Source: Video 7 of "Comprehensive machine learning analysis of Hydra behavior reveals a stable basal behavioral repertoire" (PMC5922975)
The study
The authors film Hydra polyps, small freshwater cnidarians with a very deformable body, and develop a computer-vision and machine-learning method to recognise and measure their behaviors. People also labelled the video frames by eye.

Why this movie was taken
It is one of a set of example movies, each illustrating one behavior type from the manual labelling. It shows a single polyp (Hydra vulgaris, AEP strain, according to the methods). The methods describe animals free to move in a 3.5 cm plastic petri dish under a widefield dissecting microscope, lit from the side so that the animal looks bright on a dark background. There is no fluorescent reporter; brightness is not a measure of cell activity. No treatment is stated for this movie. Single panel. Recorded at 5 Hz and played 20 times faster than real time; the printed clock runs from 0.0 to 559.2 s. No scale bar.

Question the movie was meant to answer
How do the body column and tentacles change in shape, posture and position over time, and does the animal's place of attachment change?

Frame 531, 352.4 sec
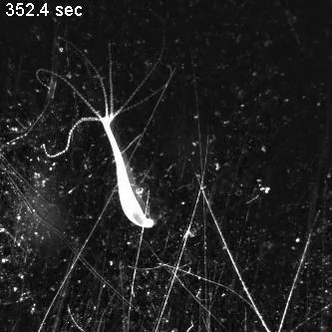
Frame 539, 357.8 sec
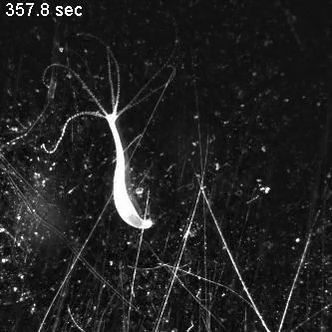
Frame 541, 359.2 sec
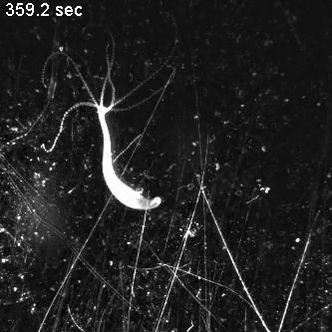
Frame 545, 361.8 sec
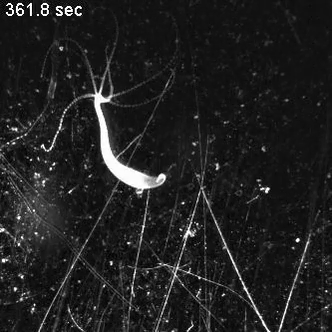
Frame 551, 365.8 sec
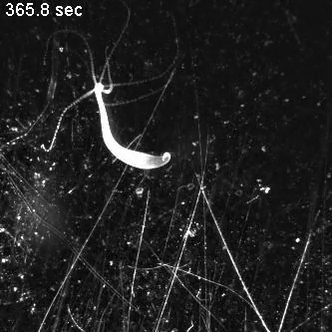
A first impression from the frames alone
One tentacle tip is parked about half a minute before the foot lets go and stays until the body contracts. Seen: this tentacle folded, crossed the neck, re-extended and swung free, and from about 330 s its tip stayed almost in place. It held there through foot release at 358-359 s and the pivot, shifted only slightly by 391-392 s, and was withdrawn by 399 s as the column balled up. Established: somersaulting Hydra are described as gripping with the tentacles while the foot is off. Inference: the tentacle rearrangement may prepare an oral anchor before the disc detaches, which would make release a planned handover. The shaft is often slack, so the tip could be holding without pulling, or merely lagging in still water.

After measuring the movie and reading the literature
Hydra tentacle tip stuck before foot lets go
In two filmed Hydra somersaults one tentacle tip stayed on one spot from 30-60 s before the foot let go until after it had, but tips of the same animals also parked and left without any release, so this looks like ordinary sticking and not a shown preparation.

A somersaulting Hydra must hold on with something while its foot is off the ground. The first reader saw one tentacle tip settle before the foot let go and asked whether this prepares an anchor.

First, what is missing. No side view shows contact, and two somersaults cannot test timing. The one control available, parks in the same two movies, came out against preparation: of six parks I checked, three ended 17-204 s before any release.

The parked tip itself is real. The dish does not drift and no frames repeat. From 330 to 389 s the tip stays within 5 x 4 px while points 20 and 40 px up the same tentacle range over as much as 36 and 52 px. The foot comes off at 357.8-359.5 s, so the tip was down about 30 s before and 30 s after. The end of the tentacle turns nearly 200 degrees about the tip, which shifts only about 4 px. A tentacle lagging in still water would not turn about its free end. A second tip, parked by a scratch for about 199 s, was displaced within 1-3 s of release, so the animal's jerk could move a tip.

A second animal agrees, with less detail. In Video 11 a tip sits at one spot from 138 to 209 s and the foot leaves at about 200.5 s; the tip is then dragged away. The pivot could not be measured there.

So a parked tip was present in two of two somersaults. But parking is common: in the main movie one tip held for 37 s and left 204 s before release, and in Video 11 a tip held for about 54 s and left about 17 s before. The mechanical role also looks small. The tentacle was slack at release, and when the column contracted the tip slid from (38,140) to (65,112) while the body balled up beside the head. The main hold was probably nearer the mouth; that is inference.

The source-paper passages I read mention tentacle movements but no tip hold; Figure 1l shows this sequence, with the tentacle stretched at 392 s, uncommented. The nearest paper opened, on phototaxis, describes the tumble without tentacle contact in the passages read. Textbooks have the tentacles attach before the foot lets go; two specialist papers could not be reached.

In sum: a clear instance of ordinary tentacle sticking during a somersault, seen in two animals. Whether release waits for it is untested.

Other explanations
1. Planned oral anchor before release (about 0.15). For: 2 of 2 somersaults had a parked tip at release. Against: 3 of 6 parks ended with no release; 1 more was displaced straight after release; the main tentacle was slack at release; on contraction the column balled up by the head while the tip was dragged, so this tip was not the main holdfast.

2. Free tip lagging in still water (about 0.07). Against: turn about a fixed tip, tip fixed during the jerk that moved another tip.

3. Snagged on a scratch or debris, not glued (about 0.15, overlapping with adhesion). The scratch tip and the Video 11 tip lie at visible marks or specks. Cannot be excluded.

4. Artefact (<0.02). No drift or repeats; the spot is dark before the tip arrives and after it leaves.

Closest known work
Nearest opened: PMC11449437 (passages), Hydra phototaxis. Same: somersault as foot anchoring, swaying, tumbling in the head direction, moving the foot. Differs: the passages read give no tentacle contact or timing. What is left as new: a tip track and pivot in one somersault, a tip track in a second, and a small count of parks without release.

PMC9856110 (passages): flow detachment of the foot. PMC5080974 (passages): foot glue genes. Neither concerns tentacle hold in the passages read.

Not reachable: Naik 2020 and Yamamoto and Yuste 2023, cited by PMC11449437 (searches). They may describe this. Established knowledge, not tested in an opened source: textbook accounts have Hydra attach its tentacles before freeing the foot.

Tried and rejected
First tracker jumped to (45,149) in about a dozen frames (threshold gap); replaced. Automatic dwell list mixes in specks, foot debris and crossings, so it is not used for rates; the 6 parks were chosen by eye and re-tracked, and are not an exhaustive census. In Video 11 the tip is hidden by the column in some frames (e.g. 262, 265, 292, 301) and those were ignored; its distal angle could not be measured. The lowest-body-pixel foot estimate of a check followed only the bright column and was replaced. Searches on tentacle anchoring found nothing relevant.

